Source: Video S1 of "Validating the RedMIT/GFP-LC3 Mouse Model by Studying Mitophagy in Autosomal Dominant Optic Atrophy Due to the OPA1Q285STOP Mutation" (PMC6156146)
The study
The authors made a mouse with red mitochondria and green-labelled LC3, an autophagosome marker, to study mitophagy (removal of mitochondria by autophagy). They also crossed it with a mouse model of inherited optic atrophy carrying an OPA1 mutation.

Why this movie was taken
To follow both markers over time in living cells. The cells are RedMIT-GFP-LC3 mouse embryonic fibroblasts, without the OPA1 mutation according to the caption. Red is mRFP targeted to mitochondria by a COX VIII signal; green is GFP-LC3, which labels autophagosomes. Medium and any drug are not stated for this movie. One panel, a red/green overlay of a single z-plane from deconvolved widefield stacks, x60 oil lens. The text says images every 30 s for 8 h, but the 50 frames have a printed clock running from 00:47 to 49:47 (read as min:s, about 1 min per frame). Scale bar 0.02 mm (20 µm).

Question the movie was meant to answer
How do the mitochondrial and LC3 signals behave over time in living cells, including their brightness, shape and position relative to each other?

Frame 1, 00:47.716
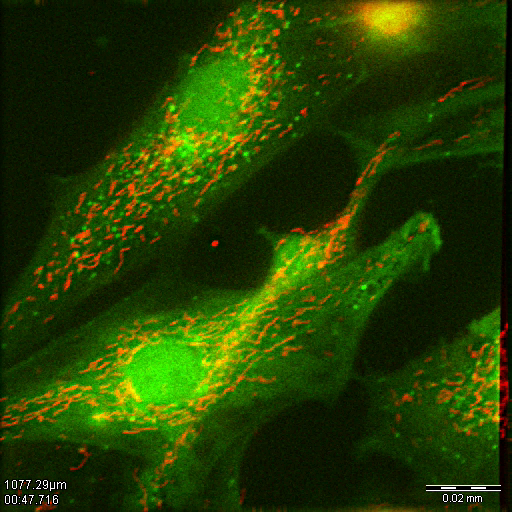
These embryonic fibroblasts carry two reporters: mRFP in the mitochondrial matrix, and GFP-LC3, which is soluble until it is conjugated to lipid on a forming autophagosome, where it condenses into a punctum. In other work, autophagosomes form around cargo, travel along microtubules toward the nucleus and fuse with lysosomes, whose acid quenches GFP while mRFP largely survives. Mitochondria meanwhile divide, fuse and move, and only small pieces fit inside an autophagosome. The movie asks whether, and for how long, LC3 structures meet mitochondria.

Neighbouring cells start in different states. The upper cell holds mostly short, separate mitochondrial rods and many LC3 puncta scattered among them, with a dense LC3 cluster beside the nucleus, probably near the centrosome, where autophagosomes and lysosomes tend to gather. The lower cell keeps longer mitochondria aligned with its axis and into its processes; its LC3 is mostly diffuse and fills the nucleus, as the unconjugated protein commonly does, with a few puncta in the protrusion behind its ruffled tip. Autophagosome load therefore appears higher in the upper cell, though one frame cannot separate faster formation from slower clearance. Most puncta lie beside mitochondria rather than on them, and overlap in the thick perinuclear region could be out-of-focus light, so mitophagy is not yet shown.

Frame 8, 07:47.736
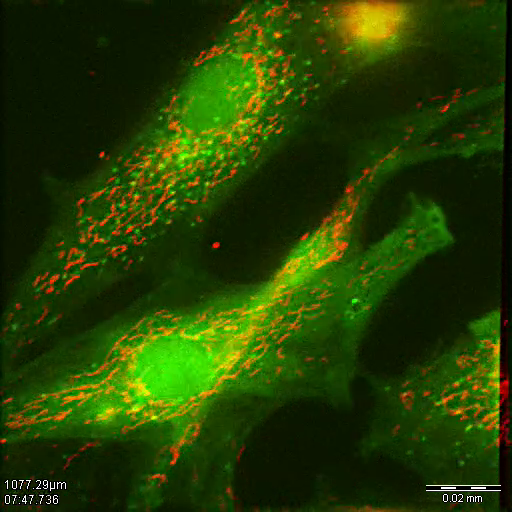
The lower fibroblast's leading side and the bulge lying against it are both reshaping, probably through local actin assembly and actomyosin contraction. The small spike on the bulge withdraws and the bulge straightens into a smooth, tapered process, mostly in the last two or three minutes, while the lower cell's ruffled tip folds and re-spreads from minute to minute. The bulge is brighter in diffuse LC3 than the protrusion beside it and packs its own dense mitochondria, so it may belong to a second cell lying across the first. The lower nucleus shifts about 2 µm toward these processes, so the cell body may be following. Mitochondria fill the straightened base, and a thin thread with short pieces ahead of it extends toward the neighbour. That fits microtubule transport plus carriage by the deforming cytoplasm; one-minute sampling cannot establish fission.

At the base of the ruffled protrusion, a bright LC3 spot stays against a dark vacuole about 3 µm across, which travels about 6 µm inward from the ruffles with a short mitochondrial piece beside it. That path fits a macropinosome, but its identity is untested. The upper cell keeps many puncta among its mitochondria, repositioned without an obvious overall gain or loss. No mitochondrial piece can be followed into an LC3 structure, so mitophagy remains unshown.

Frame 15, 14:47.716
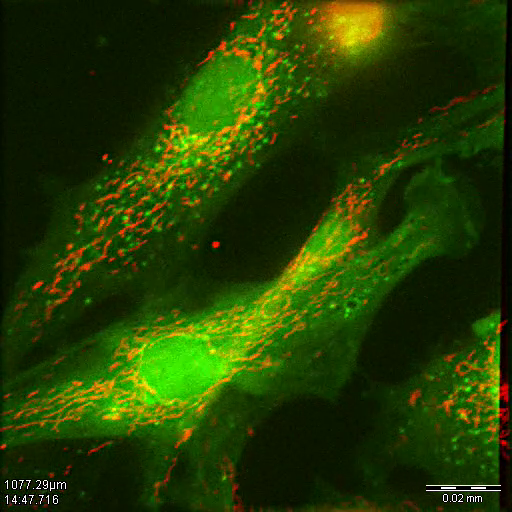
The lower fibroblast is now spreading its ruffled tip into a broad, thin lamella. Folding dominates for the first few minutes; from about 11 min the sheet widens, and a narrow spike from its edge approaches the neighbouring process by about 14 min. Branched actin pushing the membrane is the probable driver. The nucleus advances only about 1 µm, less than before, and the small spur on the trailing flank of the protrusion retracts, so the front is spreading faster than the cell body follows. Mitochondria align along the protrusion, probably on microtubules, but stop short of the new lamella, which may be too thin or microtubule-poor.

Round, dark spaces appear transiently behind the ruffles, strengthening the macropinosome interpretation. Around the persistent vacuole at the protrusion base, one bright LC3 spot gives way to several puncta, and a short mitochondrial piece stays within a micrometre or two of it. LC3 could be on the vacuole membrane or on nearby autophagosomes.

The upper fibroblast holds its nucleus almost still, its LC3 puncta stay as numerous as before among short mitochondria, and no mitochondrial capture is traceable.

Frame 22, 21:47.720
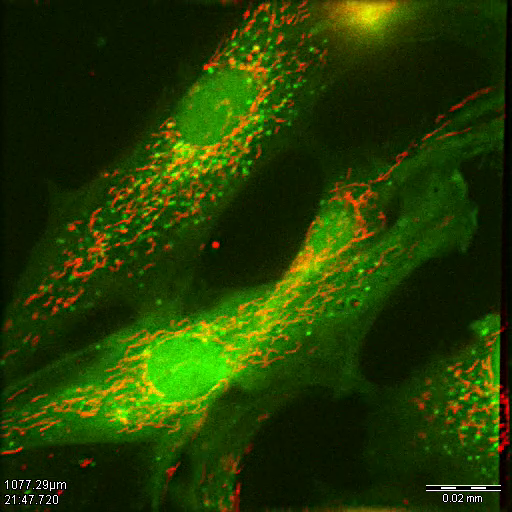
The lower fibroblast goes through another fold-and-spread cycle at its ruffled tip, probably as actin assembly at the edge competes with contraction. The edge curls into a bright crest around 16 to 17 min, then from about 19 min flattens again, and its lamella largely fills the gap beside the neighbouring process. Its lower flank draws in to a narrow spike while the nucleus advances about 2 µm, consistent with continued migration. Mitochondria now loop around the far end of the rounded bulge, leaving its middle clearer, so the bulge is probably the nucleus of an overlapping cell rather than thick cytoplasm.

The closest meeting of the two markers is at the lower cell's vacuole. LC3 brightens its rim into a nearly complete ring around 18 to 22 min. The short mitochondrial piece reaches this rim from about 16 min and overlaps the dark lumen by 21:47. It could be passing above or below, or denting the membrane; a single plane cannot show uptake.

The upper cell's nucleus moves roughly 3 µm toward its dense LC3 cluster. A hooked mitochondrion persists over or under it from about 19 min, possibly in a groove of the nuclear surface. Many LC3 puncta line the mitochondria without a clear change in number. A few spots beside the nucleus carry both markers, but crowding and out-of-focus light prevent calling this capture.

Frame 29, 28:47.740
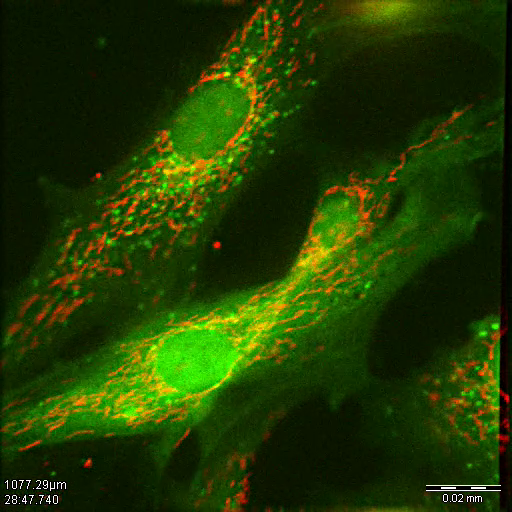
The upper fibroblast continues moving its nucleus, almost 4 µm further, and the dense LC3 cluster ahead of it now moves on by a similar distance. Actomyosin or microtubule motors could be drawing both along. Mitochondria now trace the nucleus's flank and rear, while in the far cytoplasm a tangled group straightens into short rods along the cell axis, probably along microtubules. The hooked mitochondrion over the nucleus is still visible near 24 min but gone by 26, so it may have been a passing overlap rather than lodged in a nuclear groove. LC3 puncta remain numerous and interleaved with these rods, which shows proximity and no more.

The lower fibroblast's nucleus advances about 3 µm too. Its ruffled tip folds again near 24 min, then flattens against the neighbouring process, leaving a small gap. At its vacuole, the mitochondrial piece slides back from the lumen to the rim by about 25 min and keeps its mRFP, so the overlap did not become uptake. The LC3 ring then fades to the level of the cytoplasm while the lumen stays dark. LC3 may be leaving the membrane, and this also argues that the ring was not merely an edge effect of image processing. Bright LC3 puncta remain beside it. Mitochondria cap the rounded bulge as a ring around a smooth oval, strengthening the overlapping-nucleus interpretation.

The bright rounded cell above this plane fades out at the field edge; its state cannot be read.

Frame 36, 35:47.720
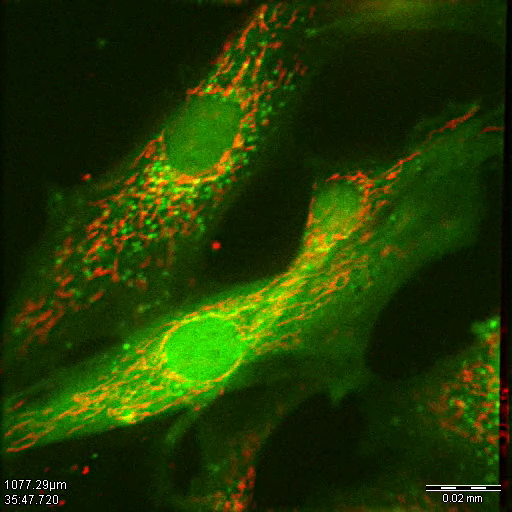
The upper fibroblast keeps its nucleus moving at much the same pace, about 4 µm, with its LC3 cluster advancing a similar distance ahead of it; the lower nucleus speeds up slightly, to almost 4 µm toward its lamella. The lower cell also pulls in its trailing flank, probably by actomyosin contraction. The broad spur there thins to a strand, and the mitochondrion inside it is no longer visible. At the front, the lamella narrows the gap beside the neighbouring process to a slit and closes it by about 35 min. Mitochondria form long parallel tracks through the protrusion, with a thread still reaching along the neighbouring process.

The vacuole at the protrusion base shrinks to a small dark spot and its bright LC3 puncta fade. That fits a macropinosome losing volume, though focus loss may dim the puncta.

A separate LC3 punctum appears at the lower cell's flank by about 32 min and stays through the interval. It shuttles by up to 5 µm between some frames and passes alongside mitochondria without carrying a lasting mitochondrial signal, so it gives no sign of mitochondrial cargo.

In the upper cell, puncta and short mitochondria stay crowded ahead of the nucleus. Faint spots near its margin may carry both markers, but no capture can be traced.

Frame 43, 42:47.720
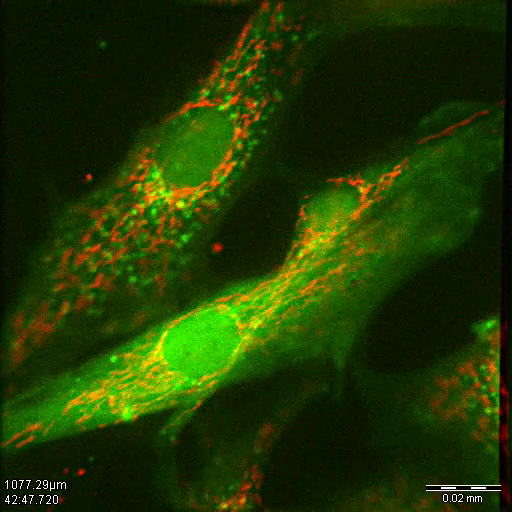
The two fibroblasts now move differently. The upper nucleus advances another 4 µm or so, while its LC3 cluster moves 2 to 3 µm the same way and becomes more compact, so the nucleus is gaining on a perinuclear hub that is itself moving. A hub around the centrosome is a reasonable guess. The lower nucleus shifts only 1 to 2 µm, mostly sideways, so its translocation has slowed.

A small lamella opens beside the neighbouring process. The mitochondrial thread there lengthens outward, its far end gaining about 7 µm by 38 to 39 min and reaching the edge of view. A gap opens behind it near 37 min, nearly closes by 39, and is open again at 42:47. Microtubule transport could stretch the thread; fission at the thin link is possible, but a link that comes and goes could also be leaving focus.

A mitochondrion is visible again in the lower cell's trailing strand, so its earlier disappearance may have been a focus change.

The solitary LC3 punctum at that cell's other flank shuttles back and forth, ending about 5 µm further toward the tail. It brushes mitochondria around 39 to 41 min without taking up their signal. If it is one structure, it has kept its GFP for some eleven minutes, arguing against strong acidification so far, although GFP can still glow weakly near pH 6 in other work (PMC4207750). The upper cell's crowded puncta still show no traceable capture.

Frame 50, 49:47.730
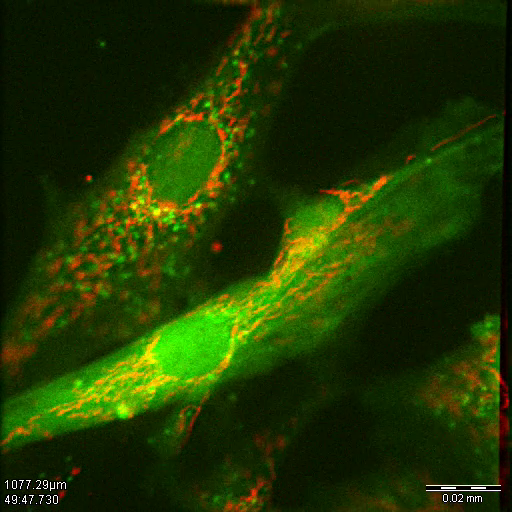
The upper fibroblast moves its nucleus another 5 µm or so, and the dense LC3 cluster travels with it for several micrometres while staying pressed to its leading side. Nucleus and cluster behave as a loosely linked unit, perhaps coupled through the centrosome and its microtubules.

The rounded bulge and its mitochondrial cap retreat by 4 to 5 µm, while the lower cell's nucleus slips back only about 2 µm. With a sharp border now running along the process, this favours an overlapping second cell. The mitochondrial thread is continuous along most of its visible length at 46:47. A break appears about a third of the way along by 47:47, and by 49:47 a short, rounded-up piece lies about 4 µm from the rest. Fission followed by shortening is the likeliest reading, though part of the thread dropping out of focus could look similar. The lower cell's flank spike retracts, while the lamella beside the process widens. A mitochondrion extends further into the trailing strand.

The solitary LC3 punctum moves about 11 µm tailward, mostly in two jumps of 4 to 5 µm, and stays GFP-positive. A compact LC3 body about 3 µm across also sits behind the lower nucleus at the cell's edge. Mitochondria surround and partly overlap it, so its cargo is unknown. Dual-marker spots persist in the upper cell's cluster, but across the movie no mitochondrial piece can be traced into lasting enclosure by LC3: proximity is shown, mitophagy is not.

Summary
LC3 is soluble until lipid conjugation places it on membranes as puncta, while mitochondria travel along the cytoskeleton and change shape. The upper fibroblast kept mostly short mitochondria among many LC3 puncta. The lower one kept longer, aligned mitochondria and mostly diffuse LC3. These differences lasted all 50 minutes, while both cells reshaped.

The lower cell's ruffled tip folded and re-spread, widened into a lamella from about 11 min, and closed the gap beside the neighbouring process by about 35 min. A vacuole with LC3 around it moved inward from the ruffles, carried its fullest LC3 ring at about 18 to 22 min, lost it by 28:47 and shrank to a small spot. The lower nucleus advanced about 12 µm by 35:47, then slowed and slipped back. The upper nucleus hardly moved until 14:47, then travelled about 20 µm by 49:47, with its LC3 cluster moving about 15 µm the same way. A mitochondrial thread lengthened along the neighbouring process and probably divided after 46:47. The rounded bulge, probably the nucleus of an overlapping cell, retreated late in the movie.

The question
The movie answers this partly. Shape and position are clear: LC3 puncta intermingle with short mitochondria and crowd beside the upper nucleus (00:47, 28:47, 35:47), while the lower cell's mitochondria stay elongated with few puncta. Most puncta lie beside mitochondria. In the upper cell, a little over four in ten sharp LC3 spots fall on mitochondrial signal, against about three in ten when the spots are displaced by 2 to 3 µm, so contact exceeds chance modestly; a single plane cannot say whether that is attachment or enclosure. One mitochondrial piece touched the LC3-ringed vacuole from about 16 min, overlapped its lumen near 21 to 23 min, and came back to the rim still carrying mRFP. One isolated LC3 punctum, if it is a single structure, kept its GFP from about 32 to 49:47 without lasting mitochondrial cargo.

Brightness is poorly answered. Diffuse LC3 in the upper cell falls by about a quarter to a third, in nucleus and cytoplasm, while the lower cell's cytoplasm stays level, so uniform bleaching is not enough; focus softens over the same period. Countable puncta in the upper cell hold near 130 until about 28 min and drop to about 90 by the end, probably mostly through that focus loss. No lasting mitochondrial capture, GFP quenching or completed mitophagy can be traced.

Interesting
1. The upper nucleus and LC3 cluster move together from about 20 min, the nucleus gaining about 5 µm on the cluster. The centrosome may link them. The movement is clear; the mechanism is a guess. A centrosome marker, brief nocodazole, or disruption of nucleus–cytoskeleton linkers would test it.

2. LC3 rings a vacuole behind the ruffles for several minutes and then leaves it while the lumen stays dark (18:47, 28:47). LC3 may be conjugated directly to a macropinosome membrane, as happens on other single-membrane compartments (PMC5813257, PMC11361636), or autophagosomes may crowd around it. Confidence is moderate for the ring and low for the cause. Fluorescent dextran would identify macropinosomes; FIP200 loss, which blocks canonical autophagy, versus an ATG16L1 WD40 mutation, which blocks conjugation to single membranes, would separate the routes. It also warns that not every LC3 structure meeting a mitochondrion is an autophagosome.

3. Neighbouring cells pair different mitochondrial shapes with different LC3 states. Shared stress, or fragmentation favouring autophagy, could explain this. The contrast is clear, but a link is uncertain with so few cells. Measuring both in many cells, with and without bafilomycin and Drp1 inhibition, would test it and separate faster formation from slower clearance.

